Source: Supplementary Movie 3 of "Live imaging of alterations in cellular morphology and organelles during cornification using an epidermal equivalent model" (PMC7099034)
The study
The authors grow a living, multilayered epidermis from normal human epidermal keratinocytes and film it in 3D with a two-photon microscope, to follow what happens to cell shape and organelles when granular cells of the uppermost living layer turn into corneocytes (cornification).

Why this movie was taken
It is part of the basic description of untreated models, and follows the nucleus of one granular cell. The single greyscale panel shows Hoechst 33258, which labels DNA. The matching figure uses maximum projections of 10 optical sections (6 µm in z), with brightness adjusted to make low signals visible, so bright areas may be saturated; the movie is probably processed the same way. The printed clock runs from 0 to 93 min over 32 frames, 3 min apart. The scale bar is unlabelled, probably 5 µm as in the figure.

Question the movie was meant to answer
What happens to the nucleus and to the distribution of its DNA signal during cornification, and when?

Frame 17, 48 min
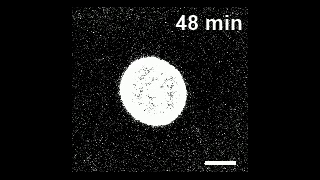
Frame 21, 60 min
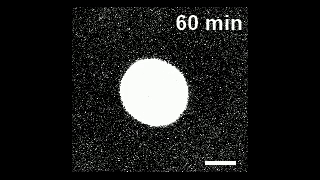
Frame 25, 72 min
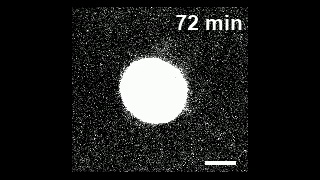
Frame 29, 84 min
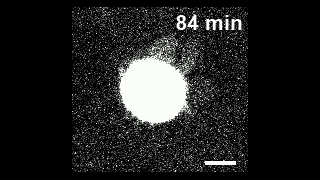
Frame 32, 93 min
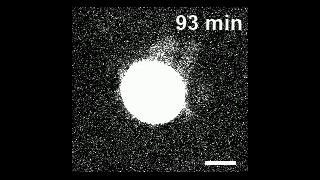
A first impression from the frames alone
Hoechst-positive lobes grow beside one side of the compact nucleus and stay confined there. Seen: a weak fringe thickens from 69 min, a patch appears on one flank by 72 min, a second grows beside it from about 75 min, and both reach only about 4–5 µm out (if the bar is 5 µm) and persist to 93 min. The flank that contracted first stays almost clear. Known: small molecules and short DNA would normally spread over this distance quickly. Inference: chromatin or DNA may leave through local openings and be held by tethering, keratin or membranes, so nuclear disposal would be directional rather than all-round. Dye or autofluorescence in perinuclear organelles could also give confined patches. Saturation of the nucleus prevents checking the matching loss.

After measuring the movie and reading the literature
DNA dye leaks one-sidedly from a cornifying nucleus
As this skin cell turns into a dead surface cell, faint DNA-dye signal appears on one side of its shrunken nucleus as three short fans; the paper already reports and shows this leak, one-sided onset was clear in 3 of 6 cells measured, and strong lasting confinement in only this one.

The tests that would decide this cannot be run here. Nothing in the files shows that the lobes contain histone or DNA rather than dye in another compartment, and nothing shows the envelope. The one runnable test, matching loss from the nucleus in the unsaturated Movie 2, was inconclusive because that rendering flickers and its plane shifts late.

What is seen is clear. When this granular keratinocyte has flattened, signal around its nucleus is even at 60 min, 19-27 grey levels. By 93 min it is 113 at upper right, 33-38 on the left and 38-40 below. Three fans, not two, are separated by dark clefts. The upper fan gains about fivefold between 69 and 93 min while its half-height edge stays 2.8-3.8 µm out. The same patch appears in a plane of Movie 2. Against a tidy one-sided story, the far background rises as well, the left side brightens slightly, and the future lobe side had contracted almost as far as the clear side by 42 min.

Counted over cells, one-sided onset is clear in 3 of 6, including this one. In Movie 5 a bud appears beside the nucleus just after flattening, but is an even halo about 40 min later and still spreading at 300 min. In Movie 4, cell D begins on one side and partly eases. The two Movie 11 cells show no asymmetry beyond that before leakage. Cell C in Movie 4 shows no lobe, but specks build up around it, 94 by 297 min. Strong, lasting confinement is therefore 1 of 6, and is contradicted in Movie 5.

The likeliest account is slow escape of nuclear material from a failing envelope, uneven in this cell. Whether it opens at one spot, or fails all round with shape and packing setting the direction, is untested. Dye uptake by a perinuclear compartment remains a serious rival, and the specks of cell C show that cytoplasmic structures can light up in this channel. Bleed from the white nucleus explains the thin fringe, not the fans. A deeper nucleus entering the projection occurs beside cell D but is not seen here.

The source paper already reports the leak in 14 of 17 cells as 'radial', with its delay, shows this nucleus with the same lobes in Fig 1f, and proposes lamina collapse. Retention of DNA in place was suggested for nuclease-deficient corneocytes, and lamin structures lacking DNA are known. What is left is a small measured addition, direction and reach, with its cause unknown.

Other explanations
(1) Dye, RNA-bound dye or autofluorescence in a perinuclear compartment (ER, dead mitochondria, vesicles) after death: about 25%. FOR: fans keep their outline and clefts while brightening; far background also rises; Movie 4 cell C has 20 specks at 150 min and 94 at 297 min, median about 10-13 µm from the nuclear centre, so the channel can light up cytoplasmic structures without a visible lobe. AGAINST: lobes are smooth, touch the nucleus and weaken with distance; they do not follow CellTracker Green texture (correlation -0.26 to -0.06), though that dye is not an organelle label. Not excluded.
(2) A neighbouring nucleus or layer entering the 6 µm projection: about 7%. FOR: it happens beside cell D, where a second nucleus appears. AGAINST: side views of Movie 2 keep the deeper nuclei well below, and the patch is in the xy plane too.
(3) Saturation halo and display stretch: about 5% for the lobes, likely for the thin all-round fringe. AGAINST for lobes: threefold directional difference, dark clefts, nucleus near-fully white from 54 min without lobes.
(4) All-round lamina collapse, with cell shape or free space setting direction: not separable from local opening; lies inside the 60%. The even halo in Movie 5 favours it for that cell.

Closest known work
Nearest: PMC7099034 (opened; source): same cell and same leak, described as radial DNA leakage. Left as new: direction and reach measured, one-sided in this cell and 2 of 5 others; cause unknown.
PMC5527052 (opened passages): DNase1L2/DNase2-deficient mouse corneocytes keep DNA in a nucleus-shaped compartment with DNA-free periphery; the authors suggest 'a physical or chemical mechanism for DNA retention in the position of the nucleus'. Same idea of retention; no live leak or lobes in the passages read.
PMC8184862 (opened passages): phospho-lamin A/C disperses to cytoplasmic structures without histone or consistent DNA stain, and nuclei shrink within 40 min. Same stage; warns that nuclear-derived structures need not contain DNA.
PMC5605544 (not opened, abstract in search): cytoplasmic DNA fragments in tongue keratinocytes lacking Trex2.
PMC5919969, PMC10744242 (opened passages): live cornification; review of nuclear DNA degradation; no one-sided leak in the passages read.

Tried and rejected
Contraction-first flank predicts the clear flank: not supported at 42 min. An early nuclear bump marking the later lobe: only a slight notch at 51-66 min in Movie 2. Lobes follow green-label texture: no match. Matching nuclear loss in Movie 2: inconclusive, flicker and plane shift. Movie 11 siNC and siFLG asymmetry: no larger than before leakage (siNC 1.6 before, 1.4-1.5 after; siFLG 1.4-2.9 before, partly nuclear edge from a fixed mask, 1.7-1.9 after), so not counted. Cell C sectors with a fixed mask include the larger early nucleus and were not used for onset; from 90 min the ratio is 1.2-1.3. Specks in cell C at 60-75 min (3-6, about 20 µm out) are probably edge or neighbour detections.

